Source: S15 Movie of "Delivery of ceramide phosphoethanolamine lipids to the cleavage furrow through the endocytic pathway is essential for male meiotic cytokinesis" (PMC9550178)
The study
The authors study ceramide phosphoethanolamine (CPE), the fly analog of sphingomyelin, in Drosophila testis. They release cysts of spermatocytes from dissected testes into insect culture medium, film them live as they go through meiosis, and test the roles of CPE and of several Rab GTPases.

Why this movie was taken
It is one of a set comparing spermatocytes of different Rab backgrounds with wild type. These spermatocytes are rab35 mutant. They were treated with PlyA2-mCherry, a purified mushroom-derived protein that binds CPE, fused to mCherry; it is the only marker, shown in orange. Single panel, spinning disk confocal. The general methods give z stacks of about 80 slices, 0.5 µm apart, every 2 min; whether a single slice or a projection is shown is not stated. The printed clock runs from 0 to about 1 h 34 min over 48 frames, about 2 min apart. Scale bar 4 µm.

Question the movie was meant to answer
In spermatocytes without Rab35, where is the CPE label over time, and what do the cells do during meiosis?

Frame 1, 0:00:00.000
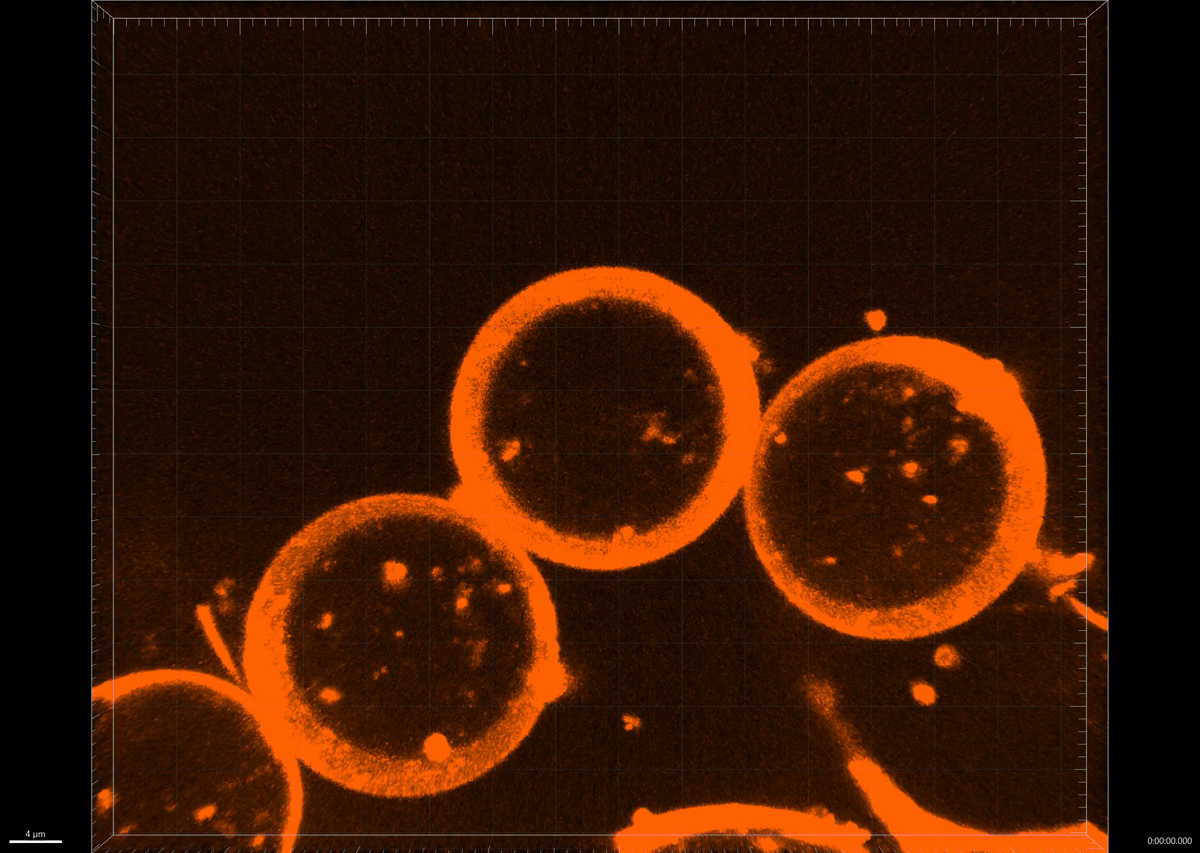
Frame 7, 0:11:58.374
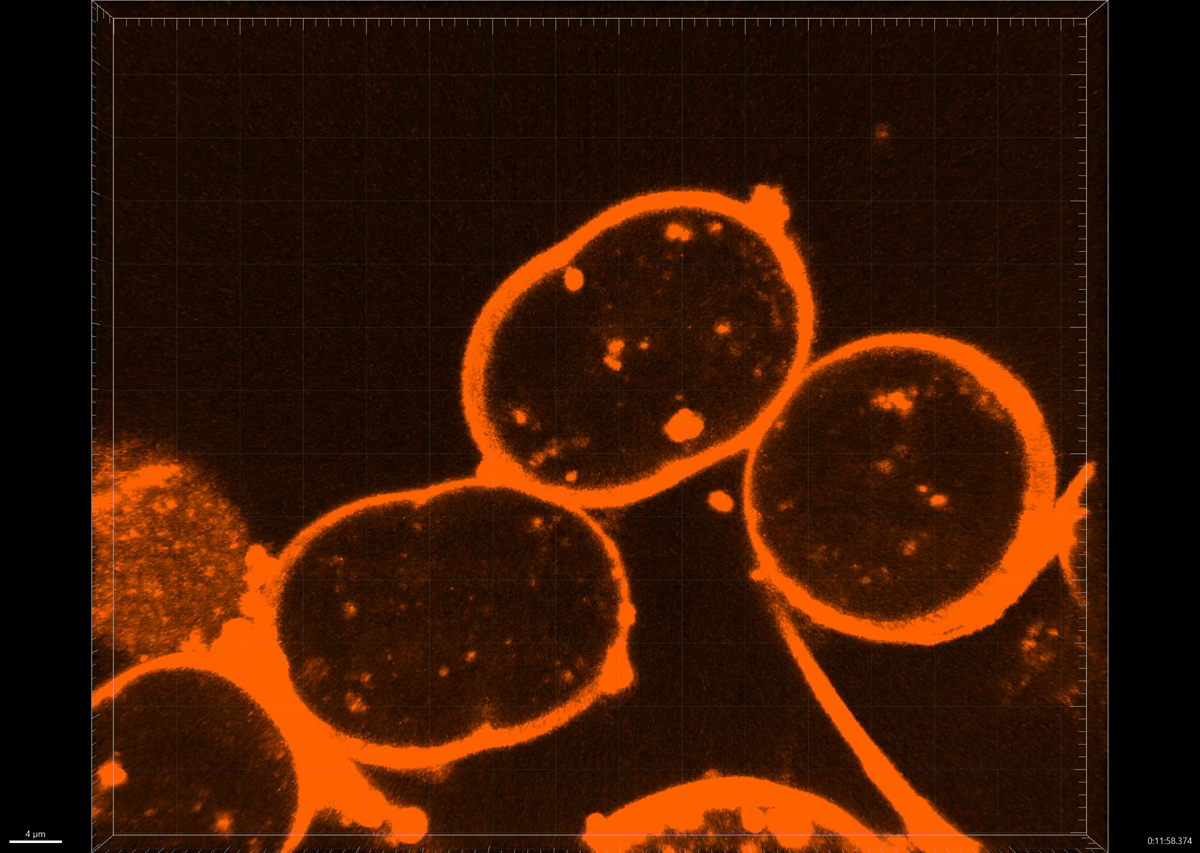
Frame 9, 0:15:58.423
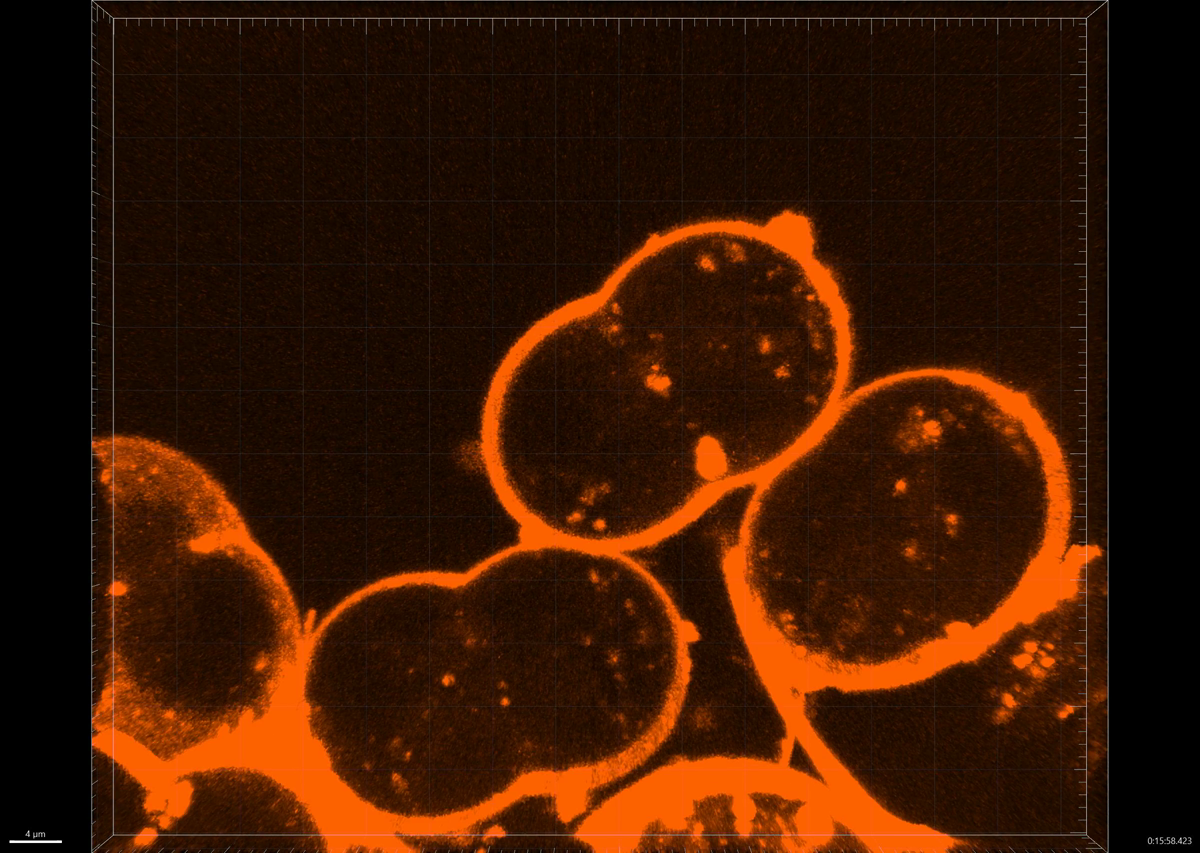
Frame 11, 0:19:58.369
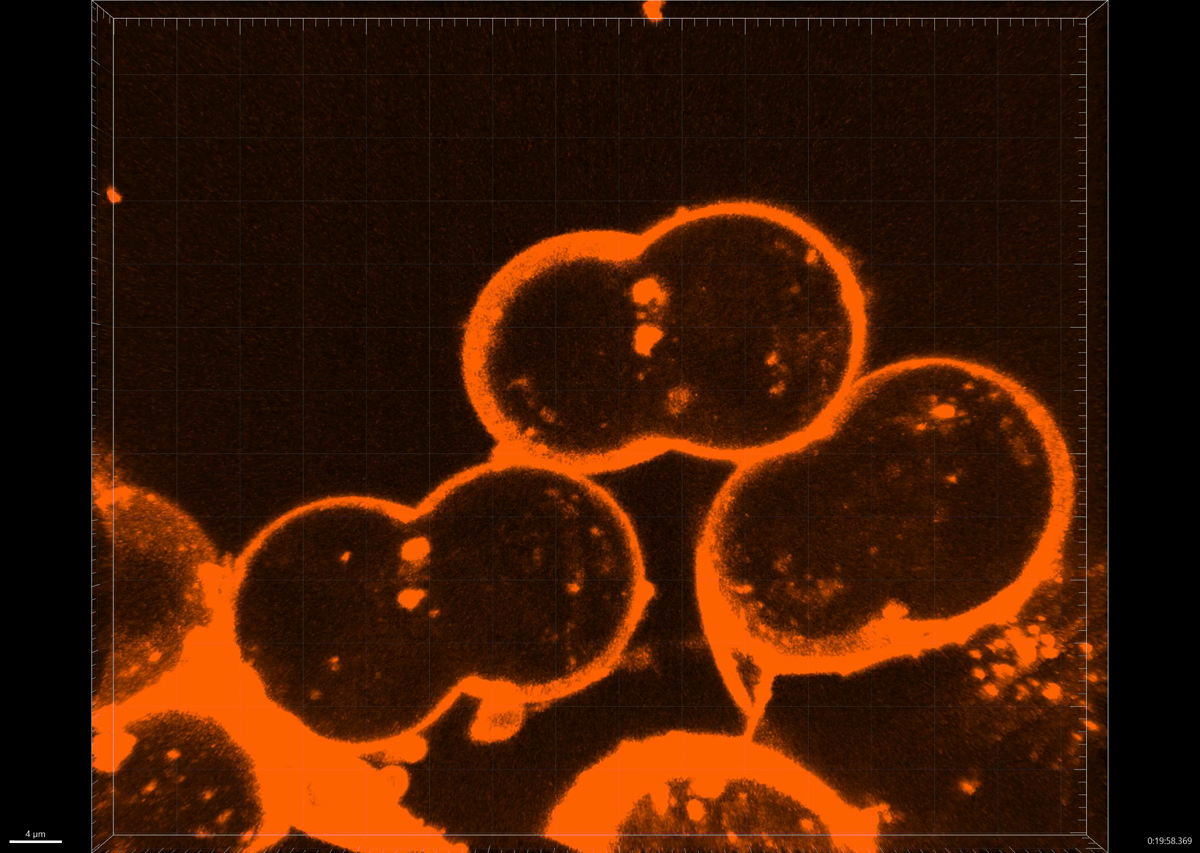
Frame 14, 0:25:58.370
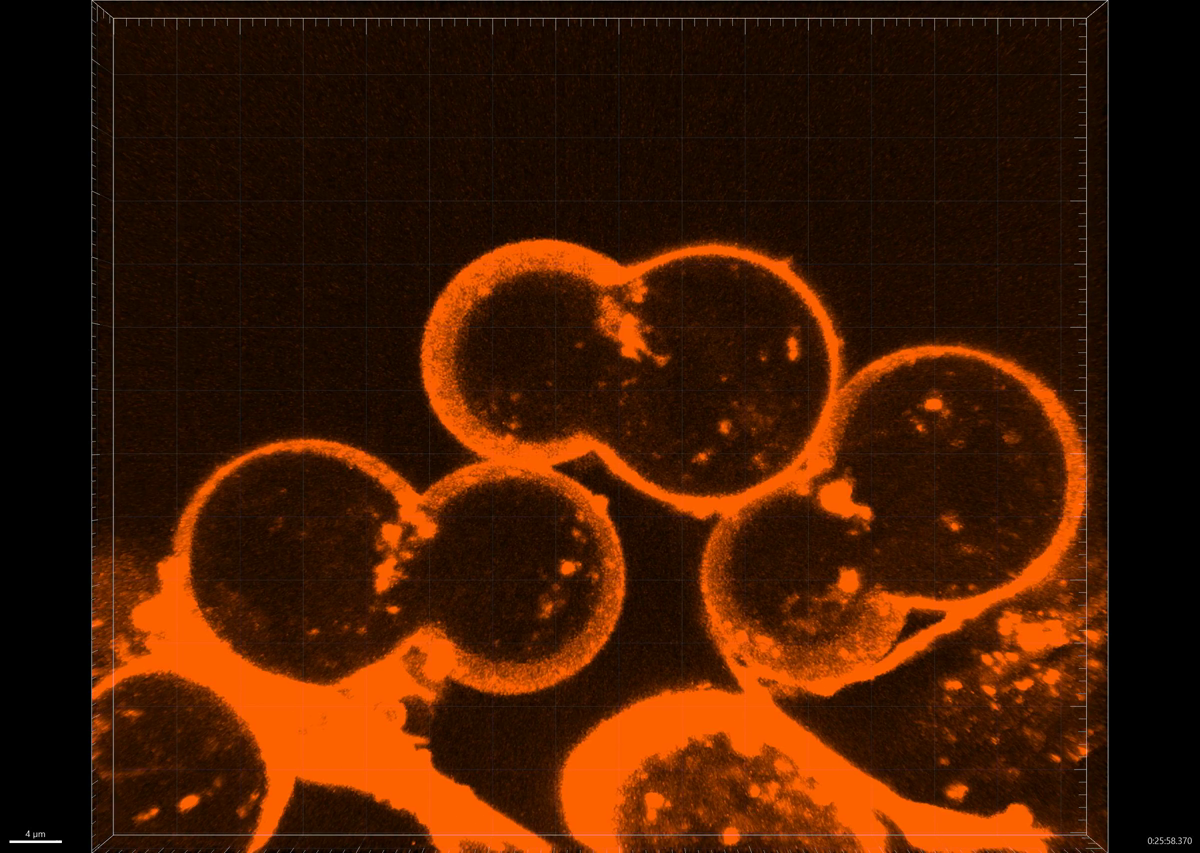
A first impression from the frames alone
Membrane-attached CPE bodies appear to mark the future furrow site before it dents inward. Seen: the upper cell has a PlyA2 bump on its lower membrane at frame 3 while still round. The bump is large by frame 6, and the furrow dips there by frames 7-9. The left cell has a similar bump on its lower membrane at frames 5-6, near its later lower notch. The right cell shows one at frames 9-11, close to its lower notch at frame 13. The notes treat midzone gathering as starting near frame 11. Inference: the equatorial cortex may fold or take up CPE-rich membrane before the ring visibly constricts, giving a local store or a positional mark. Chance folds, adherent debris and cell drift are alternatives, and only three cells are seen.

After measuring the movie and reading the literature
Lipid-rich bodies sit near some future furrows
In three dividing fly sperm-precursor cells lacking Rab35, lipid-labelled bodies lay against the membrane at four of six places around the time they pinched in, and are best read as ordinary internal endosomes near the cell middle rather than as a mark that sets the furrow.

Dividing fly spermatocytes must add membrane where they pinch in two, and the source paper argues that endosomes rich in the lipid CPE travel to that site. The first reader saw labelled bumps where rab35 mutant cells later furrow and suggested a fold, store or mark.

The chance test comes first, because it is weak. Rotating the bodies within each cell gives an equatorial share of 0.53 against 0.23 expected, p=0.055 by count and 0.042 by area, with the right cell contributing 0 of 12 detections. Since one body is counted in several frames, equatorial enrichment before furrowing is not established.

What is seen: bodies lie at or near four of six notches around the time of denting, on the lower side of all three cells and the upper side of one. Two notches form with none. Only the upper cell shows a clear body well before the dent: present at frame 3 while the cell is round, 13 degrees from the equator at frame 5 and 4 degrees at frames 8 and 9. The left cell's body shrinks to a tiny thickening by frame 7, and the right cell is already elongated when its body is clearest.

The fold or mark reading is not supported. The upper body is round, shows a gap from the membrane at frame 7 and moves inward. Both Rab11-inhibited cells that furrow do so with no body at the equator, so such bodies are not required to begin a furrow, at least in that background.

The best reading is ordinary endosome behaviour. The paper shows similar bodies overlapping Rab4 and Rab7, gathering at and docking on the furrow, and a normal furrow share in rab35 cells, one with a single very large body. The identity of the bodies in this movie is inferred, as there is no second marker. Chance placement is the main rival.

Does gathering precede the dent? The Rab7 movie is mixed. One cell lines up endosomes, mostly Rab7 signal, across an elongated cell with little furrow; another is dented while its endosomes are still scattered; a third does both at about the same time. So early arrival is possible but not general.

The paper does not time arrival against the first dent in the text and figures examined, including S8, S9 and S10. The nearest other paper opened reports Sec8 in a broad equatorial cortical zone in the same cell type. What is left as new is a possible timing detail, clear in one of three cells, of a known process. Cause and function are untested, and the saturated rim and single view limit all of it.

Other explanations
1. Fold, local CPE store or positional mark (about 0.07). For: the upper cell's body is within 13 deg of the later furrow from frame 5 and the lower notch of 3 of 3 cells has a body near it in time. Against: 2 of 6 notches form without one; the left cell's body is gone as its notch deepens; 2 of 2 Rab11 DN cells furrow without one; the upper body leaves the rim. A fold without positional role stays possible for the left and right cells. 
2. Chance placement of peripheral endosomes (about 0.2). For: 11 of 20 detections beyond 55 deg, rotation p=0.055 by count; Fig 5A shows rim-adjacent bodies in wild type. Against: 6 of 9 larger detections are equatorial. 
3. Debris on the outer surface (below 0.03 for these bodies). Outer lumps exist, but the listed bodies bulge inward. 
4. Focus or display effect: the saturated rim thins from frame 1 to 7, which can make a body seem to appear and grow; contributes to the apparent growth and cannot be excluded.

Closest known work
PMC9550178 (source, opened in part) is nearest: same label, same mutant, endosomes at and docked on the furrow; it differs in not timing arrival against the first dent. PMC4631508 (opened in part) is the nearest other paper: in dividing fly spermatocytes Sec8 is enriched in a broad cortical zone at the equator, and the exocyst is needed for anaphase elongation, early ingression and Rab11 recruitment; differs in following a tethering complex, not CPE bodies. PMC4006750 (opened in part): GOLPH3 at the furrow and needed for Rab11 there. PMC4029619 (abstract opening only): myosin, anillin and actin concentrate at the equatorial cortex after microtubule contact. PMC10445802 (abstract opening only): Rab35/Rab39 recycling supports fast furrow ingression. Left as new: only the possible early timing, clear in one cell.

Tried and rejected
Automatic rim-body segmentation misses the upper body at frames 3-4, where the rim is thick and saturated, and at frame 7, where it is detached. Narrowest-plane position is meaningless in round cells. An image-based kymograph with rotation test returned no output; it was replaced by a rotation of the printed detections, which uses the same repeated bodies and so is not a strict test. The earlier statement that the left cell has nothing at its notches at frame 7 was narrowed after the close-up. S11 was first read as early gathering; a closer look at three cells shows mixed timing. Wild-type rim comparison rejected as not comparable.

